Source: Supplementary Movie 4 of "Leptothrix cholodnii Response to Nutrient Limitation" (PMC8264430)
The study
Leptothrix cholodnii SP-6 is a filamentous bacterium whose cells can form chains wrapped in a self-secreted sheath. The authors move cells from complete synthetic medium (MSVP) to media lacking one or more nutrients and film them in shallow microfluidic chambers.

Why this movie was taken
It is one of a series with one medium per movie. By its caption and file number this is MSVP-Fe, made without iron sulfate; the medium is not printed in the frames, so this rests on the caption alone. Single greyscale transmitted-light view, with no fluorescent marker. The square outline is the chamber, nominally 100 × 100 µm and about 1.3 µm high, so cells stay in one plane; medium is supplied by a syringe pump at 25°C. The printed clock runs from 00:00 to 13:18, read as hours:minutes (units not printed). The scale bar is unlabelled; judged against the chamber width it is about 10 µm.

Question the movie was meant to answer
How do SP-6 cells behave over time in medium without added iron, in division, chain length and shape, and continuity of the chain?

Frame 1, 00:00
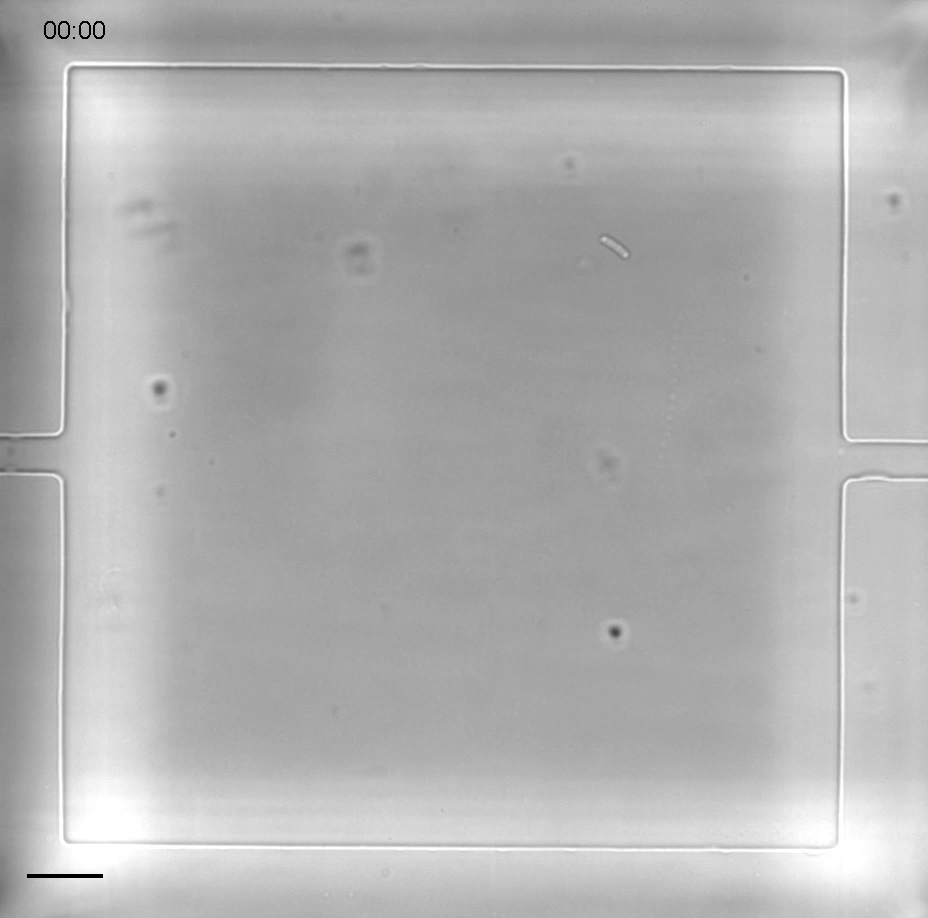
A single Leptothrix cholodnii cell sits in the chamber as a possible founder of a filament: one slightly bent rod, roughly 4–5 µm long and 1 µm wide, with no attached neighbours. In this species, cells elongate and divide across their long axis. From other work, daughters stay end to end because secreted nanofibrils of polysaccharide and protein weave into a sheath around the chain, so growth normally lengthens a filament.

The experiment tests how much of that depends on supplied iron. Iron serves respiratory cytochromes, iron–sulfur enzymes and, in many bacteria, the ribonucleotide reductase that makes DNA precursors. Shortage could therefore slow growth, or block division while elongation continues, giving long undivided cells. Iron stored in the cell or present as trace contamination may delay any effect. Sheathed Leptothrix is also known for collecting iron oxides, but that coating is separate from the cell's metabolic need.

At this starting point the rod has no clear constriction, so I read it as one cell, though an early septum could go unseen. No sheath is resolved around it; a thin, young one would give little contrast in transmitted light. The chamber shows no other clear cell, and the enlarged corner is empty. Growth and iron status cannot be judged yet.

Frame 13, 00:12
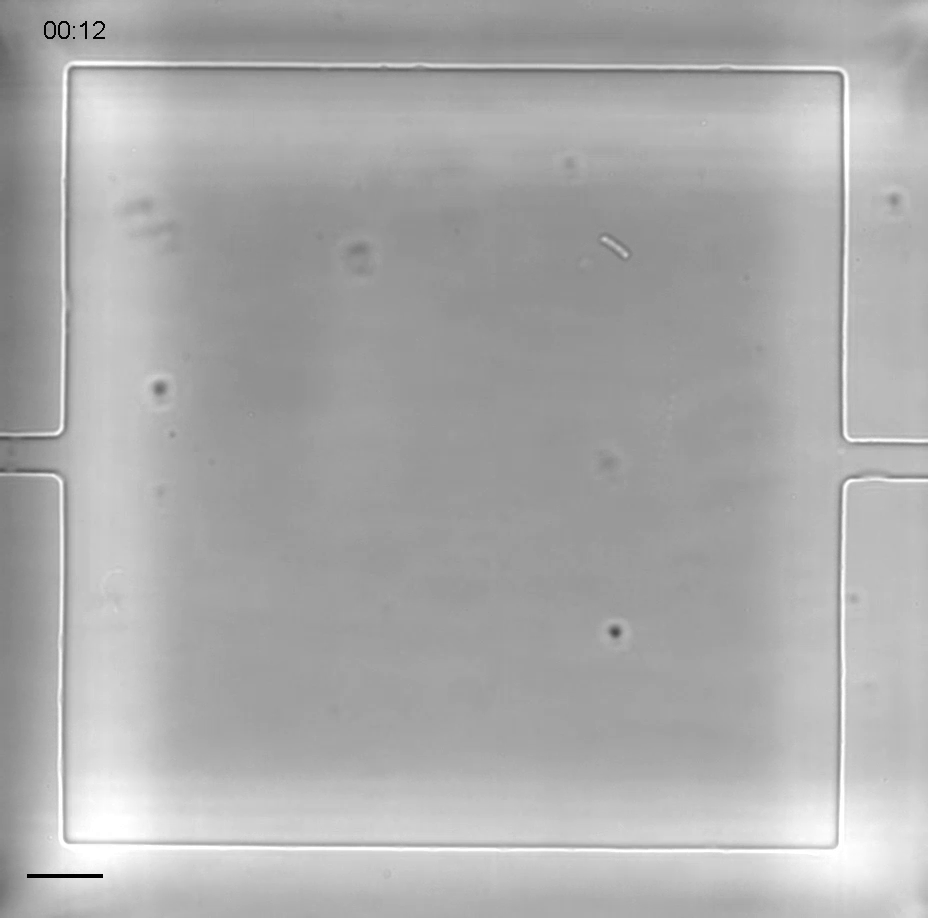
The founder cell shows no resolvable growth or division in these first 12 minutes. It remains one slightly bent rod of about 4–5 µm, with no visible constriction and no daughter. This doesn't yet point to iron shortage: if the cell doubled its length over, say, two to three hours, it would gain only about 0.2–0.35 µm here, near the limit of what this view can measure. A lag after transfer and slow, normal elongation would look alike, and any iron carried in from the complete medium could still be supporting metabolism.

The cell also keeps its position and angle throughout, so it isn't swimming or being carried along by the medium. It is probably held by adhesion, since Leptothrix nanofibrils are known from other work to help cells attach to surfaces. The low ceiling, barely higher than the cell is wide, could also pin it, and weak flow inside the chamber would contribute. No fibrils or sheath are resolved to decide between these.

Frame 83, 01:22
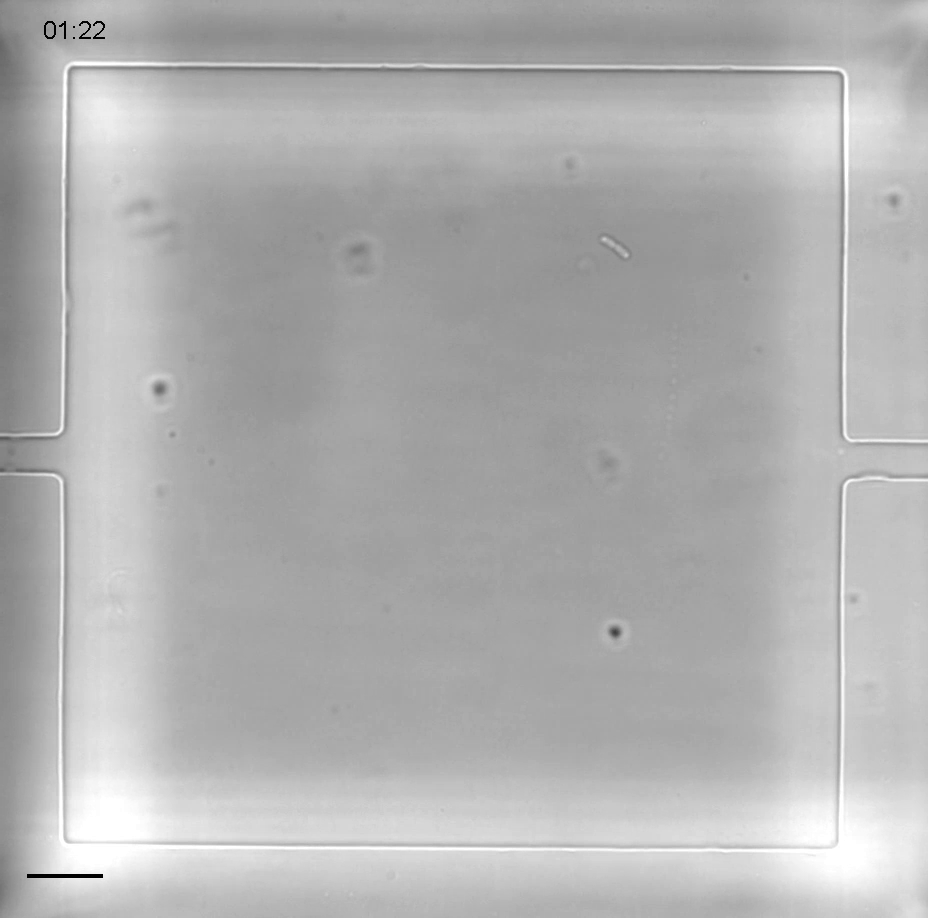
The founder cell is starting to divide while barely elongating. Midcell narrows gradually and at one place through these 70 minutes, while the brightness of the rest of the cell stays steady. That fits an early septum better than a focus change, because a rod can divide using length it already has. No separated daughters are visible.

The cell remains a lone rod of about 4.5 µm that gains only about 0.1 µm, with both poles in nearly the same place. That is more informative than the first 12 minutes: at a two- to three-hour doubling time it should have gained roughly 1.4–2.2 µm, which would be easy to see. The cell is therefore in a lag or growing much more slowly.

Iron shortage could contribute by limiting respiration, but adjustment to the transfer and chamber, or a cell that was already slow, would look the same. Only later growth, or its absence, can help separate these. The cell's unchanged position and angle still fit adhesion or confinement.

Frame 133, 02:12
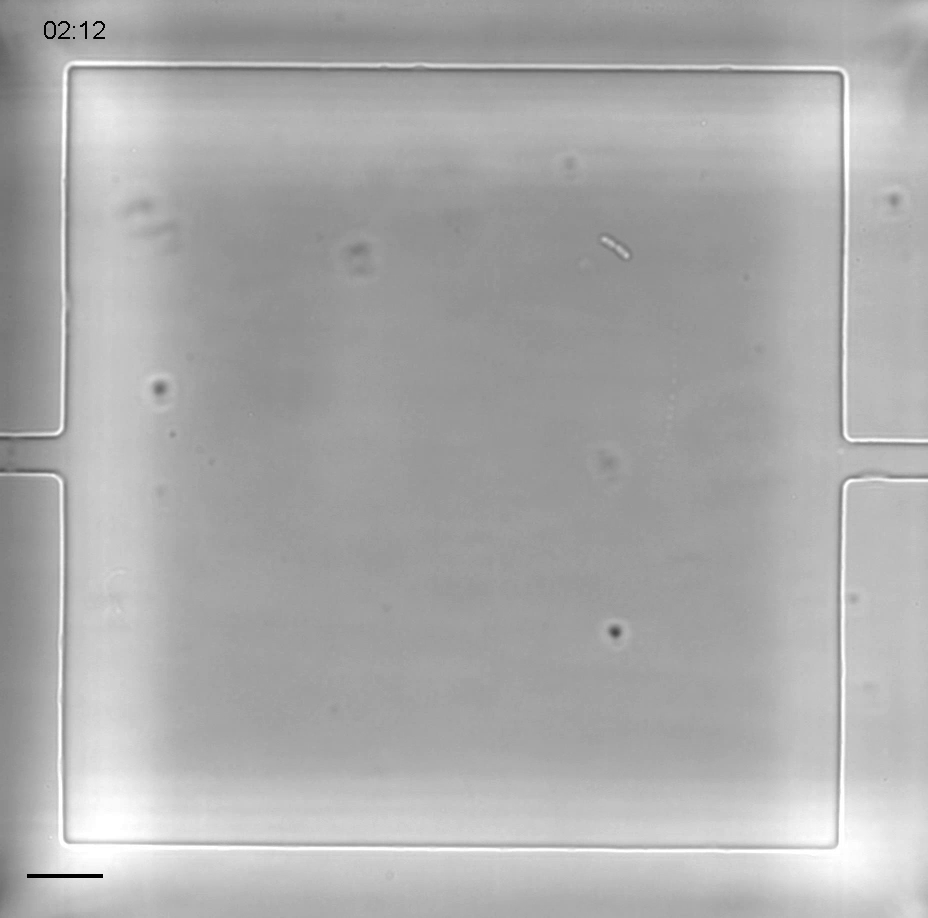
The founder cell now appears to be dividing at its middle while its total length stays at about 4.5–5 µm. The slight waist suspected at 01:22 is clearer, and the rod reads as two similar halves, each a little over 2 µm, still end to end. That strengthens the early-septum reading, although focus still affects how sharp the waist looks, and I can't tell whether the cytoplasm is already partitioned.

In rods generally, an FtsZ ring directs septal wall synthesis at midcell. This cell may be finishing a cycle begun in complete medium, with its chromosomes already copied, so division would need little new growth or iron. If so, iron shortage has not blocked this septation, which argues against simple filamentation for now.

Growth remains the slow part: even a three-hour doubling time would have added well over 2 µm since the start. Lag and limitation remain indistinguishable. The halves show no gap or shift, so the pair remains joined.

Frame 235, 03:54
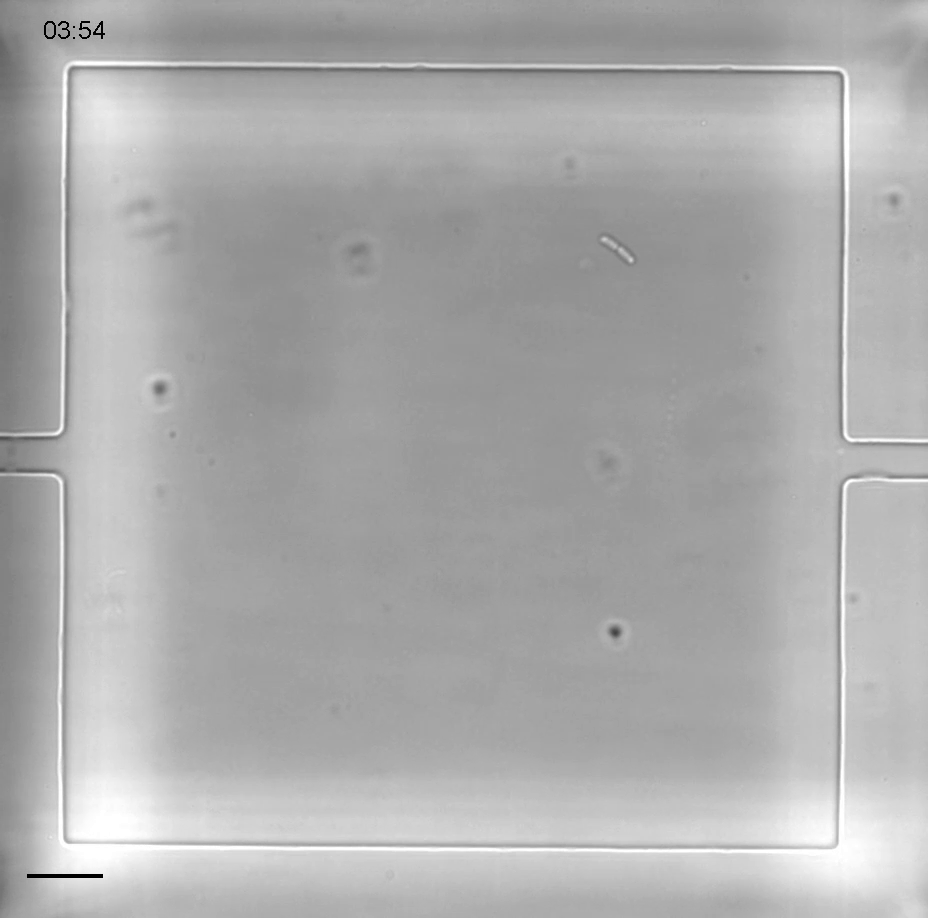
The founder cell has now become a pair of end-to-end daughters, and the pair has begun to lengthen. A sharp dark line separates two rods of roughly 2.7 µm where there was only a waist, so division at midcell is probably complete, or nearly so. Whether the envelope is fully split can't be resolved. This supports the septum reading and shows that medium without added iron has not prevented this division.

The pair has gone from about 4.6 to 5.5 µm in 102 minutes, nearly all of it after about 02:30. Averaged over the interval that is a doubling in roughly seven hours, but the pair adds length faster as the interval goes on. Some of the gain may come from the daughters' new poles rounding and moving apart; the rest is probably new wall. Growth may be emerging from lag, supported by stored or trace iron, or may be running at a limited rate.

One outer pole stays put while the other advances, so one daughter is probably anchored and its sister is pushed outward. The two remain aligned, held by a young sheath, incomplete separation or confinement.

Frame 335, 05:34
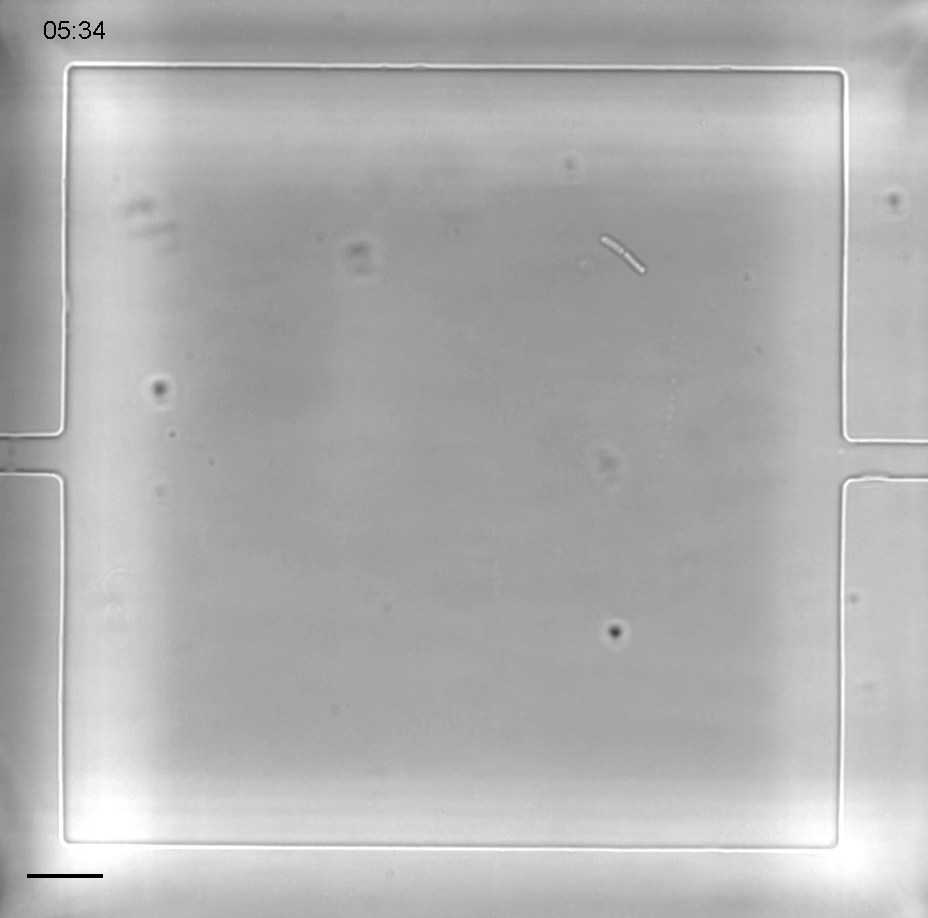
Both daughters are now elongating steadily, so the lineage appears to have left its lag and resumed growth without added iron. The pair lengthens from about 5.5 to 7.4 µm in 100 minutes, and each daughter goes from roughly 2.7 to 3.7 µm. If growth is exponential, that implies a doubling time of just under four hours, against about seven in the previous interval. This favours the lag explanation for the slow start and argues against severe iron limitation so far. Stored or trace iron is probably still supporting respiration and biosynthesis. In the study's complete-medium movie, two chains are already growing within the first hour and double in two to two and a half hours by this time, so this lineage is late or slowed; one cell cannot say which, or whether iron is the reason.

The outer pole that stayed put earlier is still fixed, while the junction and opposite pole move away from it. Attachment is therefore probably near that pole, with growth of both cells pushing the chain outward. The daughters remain joined in line at a distinct septum, and neither shows a clear new constriction. They are not yet longer than their founder, so this isn't division arrest.

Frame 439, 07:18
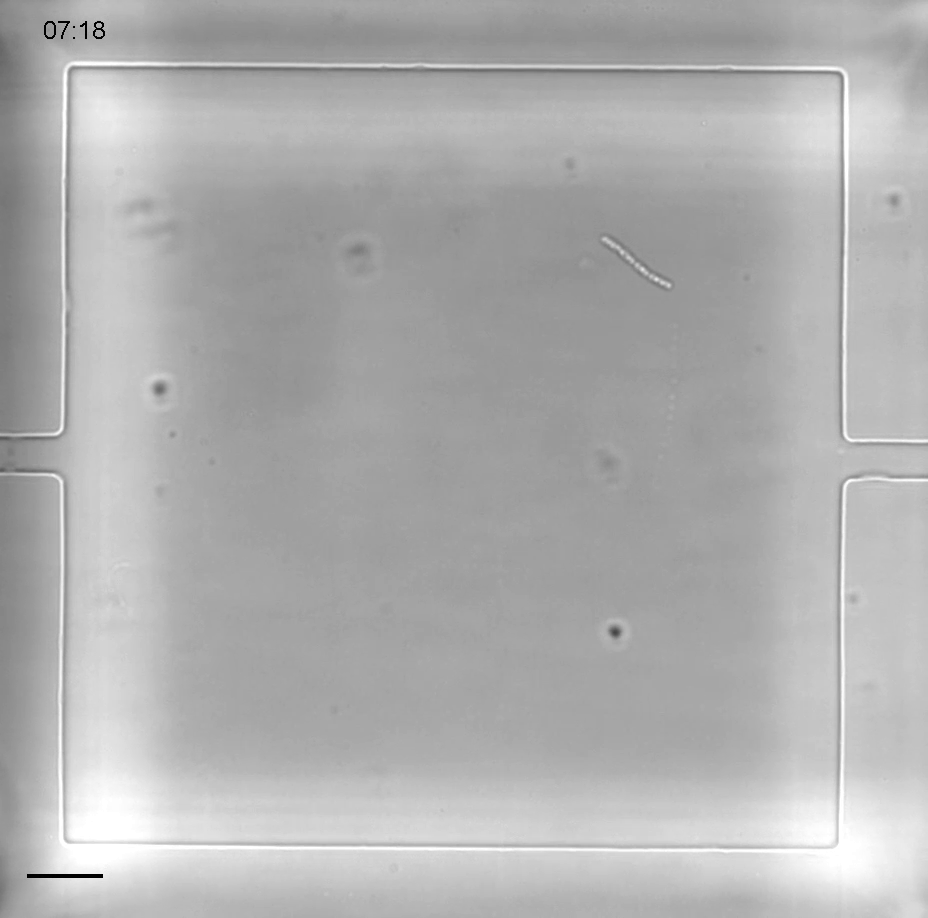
The chain is dividing again as its growth quickens. A second constriction appears in the outer daughter from about 06:10 and by 07:18 is a dark gap across the cell, much like the first septum, which still lies near the chain's midpoint. The outer daughter is now two cells of roughly 2.4 and 3.4 µm. The anchored daughter, about 5.5 µm, shows no equally clear septum, so the sisters are out of step. Division therefore continues without added iron sulfate, in cells near the founder's size.

The chain lengthens from about 7.4 to 11.3 µm in 104 minutes, a doubling time just under three hours against nearly four before. That further supports recovery from lag; stored or trace iron is probably sufficient for now.

The original fixed pole has not moved, so nearly all the new length appears as advance of the opposite end. The first septum stays near half the chain's length, so both daughters' lines are lengthening alike. The chain now curves gently, probably from friction or local adhesion resisting that push.

The cells also look granular, with bright spots about 1 µm apart. They may be polyhydroxybutyrate granules, which Leptothrix is known to store, although focus could exaggerate them. The chain remains continuous.

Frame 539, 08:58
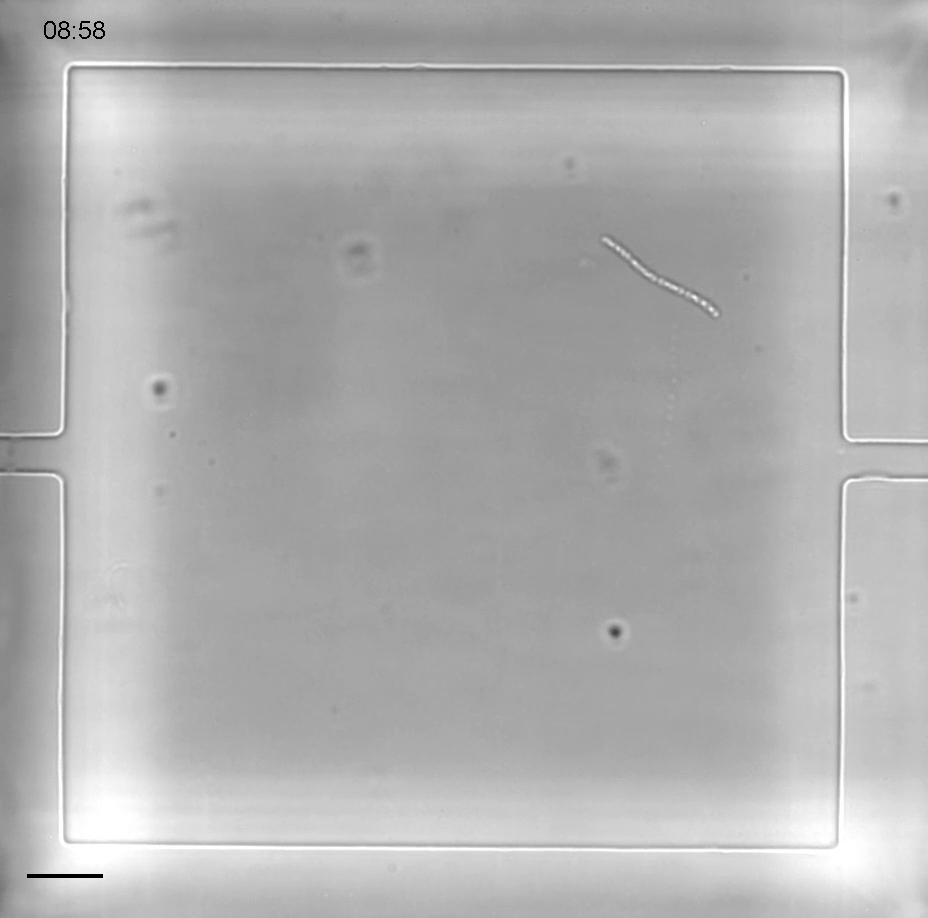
The filament keeps dividing and lengthening, now at a nearly steady relative rate. The anchored daughter gains its own midcell septum from about 07:45, roughly 90 minutes after its sister, and the gap persists at the same fraction of the chain's length. At least four cells are now joined, most of them 4–5 µm long, and another gap in the outermost cell from about 08:15 may be a fifth cell forming. Cells near the founder's length argue against filamentation by division arrest.

The filament grows from about 11.3 to 18.4 µm in 100 minutes, without pause or jump, a doubling time of roughly 2.4 hours against just under three before. The lineage seems to have come out of its lag. It shows no iron limitation yet, so stored or trace iron is probably still covering respiration and biosynthesis.

The anchored pole moves by no more than about 0.2 µm while the free end advances about 7 µm. The first septum is carried outward from 5.6 to 9 µm from that pole, but the bend stays at about 8 µm. The bend is therefore a feature of the path the chain follows, probably set by local adhesion or drag, and not of that cell junction. No gap or side-slip appears, so the chain remains continuous.

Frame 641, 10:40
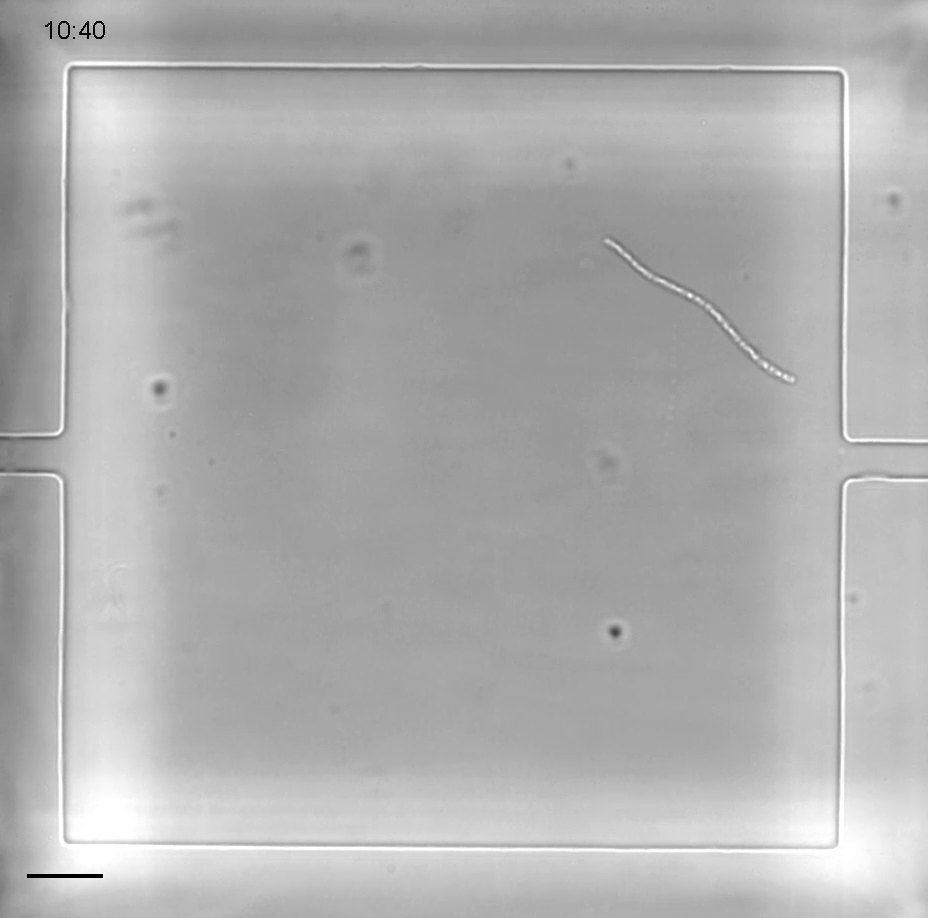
The filament is growing at its fastest relative rate, and that rate has levelled off. It lengthens steadily from about 18 to 31 µm in 102 minutes, a doubling time of about 2.2 hours, little different from before. The founder's first septum still lies at the chain's midpoint, so the two daughters' lineages have contributed equally: growth comes from cells throughout the chain, not from the tip. That agrees with earlier observations that L. cholodnii cells divide regardless of their position in the sheath [PMC5037351].

The earlier septa persist and new dark gaps appear between them, most clearly in the two middle cells after about 09:10. These probably mark the next round of division, which would give about seven or eight cells averaging around 4 µm. Granules make the newest gaps less certain.

The lineage is now about seven times its founder's length at similar width. With no uptake, inherited iron would be diluted about seven-fold, so trace iron, scavenging or generous reserves probably sustain growth; limitation still isn't visible.

The anchored pole creeps only a few tenths of a micrometre, and the older bend stays about 8 µm from it while cells pass through. The chain probably slides along a path set by local adhesion, perhaps by a surface-bound sheath, though none is resolved. It remains continuous.

